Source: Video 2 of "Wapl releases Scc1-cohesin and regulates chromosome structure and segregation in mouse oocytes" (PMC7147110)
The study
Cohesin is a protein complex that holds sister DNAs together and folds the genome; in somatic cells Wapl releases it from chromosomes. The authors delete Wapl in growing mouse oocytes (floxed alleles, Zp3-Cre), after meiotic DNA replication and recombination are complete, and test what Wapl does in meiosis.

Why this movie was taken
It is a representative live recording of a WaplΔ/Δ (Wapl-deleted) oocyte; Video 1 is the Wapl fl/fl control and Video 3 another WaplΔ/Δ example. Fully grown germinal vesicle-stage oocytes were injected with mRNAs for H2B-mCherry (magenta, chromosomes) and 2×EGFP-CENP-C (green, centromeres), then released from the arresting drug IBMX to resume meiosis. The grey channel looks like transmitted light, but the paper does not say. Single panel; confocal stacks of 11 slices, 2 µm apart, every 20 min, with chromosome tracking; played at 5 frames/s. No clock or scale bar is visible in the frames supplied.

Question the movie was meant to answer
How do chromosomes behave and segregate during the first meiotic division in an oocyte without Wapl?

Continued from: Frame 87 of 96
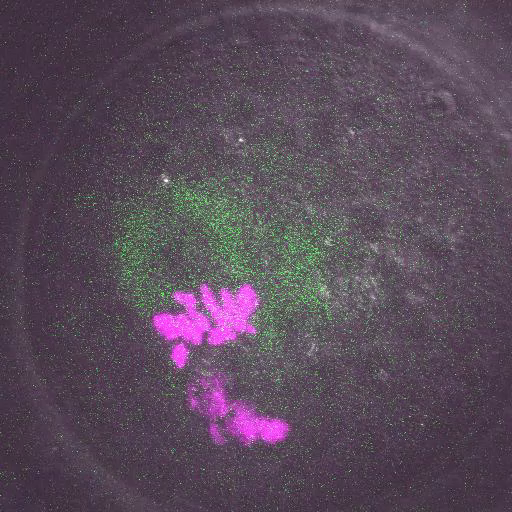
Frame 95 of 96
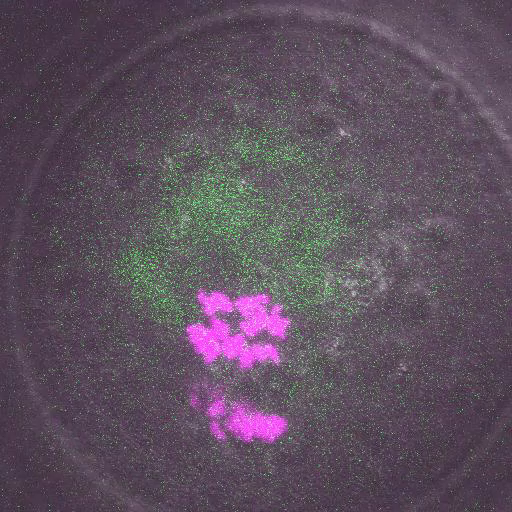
The oocyte ends the recording still in meiosis II, about 80 min later and roughly 6 h after anaphase I, with its chromosomes in a loose plate that neither tightens nor enters anaphase II. The lone compact body first appears to rejoin the band's edge. The band then loosens, leaving one short body clearly apart on the low-EGFP side and others loosely attached, and these draw back into a crowded ring. Finally the chromosomes form ragged groups around gaps. Through all this the set stays about the same size, so it is loosening locally rather than dispersing.

Staying in meiosis II is expected, because mouse oocytes arrest at metaphase II until fertilization. Gaps alone do not show failed alignment: the study's control oocyte ends as a gapped rosette too, although a rounder one. The bodies that leave and rejoin could reflect unstable attachments or chromosomes lacking a sister to balance tension; slight spindle tilt could add to it. The short bodies could be single chromatids, but indistinct CENP-C leaves sister cohesion untested.

The second set's inner group brightens, then fades while its outer part persists, again suggesting depth. Its boundary is not visible here. Without Wapl this oocyte parted most homologs, but single oocytes cannot tie the lagging and misalignment to Wapl loss.

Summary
With each time point shown twice, the movie spans about 16 h. The oocyte resumes meiosis and probably loses its nuclear envelope at 40–60 min. Its chromatin condenses, then by about 80 min rings a hollow with CENP-C facing inward, probably around an unlabelled microtubule ball. By 5–6.5 h, opposing pulls stretch many bodies while their bulk stays joined, as expected of bivalents held by chiasmata and arm cohesin. A crooked band forms and moves off-centre toward the cortex, but chromosomes leave and rejoin it, and one still lies apart at 9 h.

Anaphase I begins between about 9 and 9.3 h, presumably as separase cleaves arm Rec8. One chromosome lags, and by about 9.7 h two sets are separated, one in the cortical bulge. The oocyte set stays condensed, spreads by about 11 h, and forms a rough meiosis II plate at about 12 h. It then stays a loose plate of steady overall size, turning and loosening locally until recording ends. The second set leaves and re-enters the imaged depth, and a curved outline around it is clearest at about 13 h.

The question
The movie answers this partly. This Wapl-deleted oocyte condenses its chromosomes, stretches likely bivalents and parts two chromosome sets (frames 33, 39–41, 57–59), so Wapl is not strictly required for these steps here. Segregation is untidy: alignment is incomplete before anaphase (frames 53–55), and one chromosome lags near the neck while two small bodies lie at the interior pole (frame 57). The lagging chromosome clears by frame 59, so it is not a lasting bridge. In the control recording (Video 1), bivalents line up in parallel by about 5 h and two sets part near 10 h without a visible laggard. In another Wapl-deleted oocyte (Video 3), drawn-out chromatin trails between the parting sets. The contrast fits defective homolog separation without Wapl, but these are single oocytes. Overlap prevents counting, so homolog missegregation, early sister separation and final ploidy remain unknown here.

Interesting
1. The two small bodies in frame 57 might be sister chromatids separated early, perhaps from the unaligned chromosome in frames 53–55. Confidence is low, since neither was tracked through anaphase and both could be small whole chromosomes. Finer imaging of kinetochores every few minutes, plus metaphase II spreads, would test this; spreads of metaphase I oocytes would reveal univalents.

2. Anaphase I starts with a chromosome still unaligned. Mouse oocytes tolerate a few misaligned chromosomes (PMC3898714), but Wapl loss could also weaken the checkpoint: authors of a pig oocyte study report that Wapl supports Bub3 and checkpoint activity in pig, and cite the same in mouse (PMC8054420). Confidence is low from one oocyte; a nocodazole arrest test and kinetochore Bub3 staining would separate these. In meiosis II, gaps in the plate are not evidence of a defect, since the control has them too; only the bodies leaving its edge (frames 87 and 91) hint at poor attachment or single chromatids.

3. The second set stays condensed near the oocyte set. A curved outline around it in frames 77–79 makes an overlying, retained polar body more likely than chromatin returned after failed abscission, but no boundary is clear by frame 95. A membrane label and deeper stacks would decide.

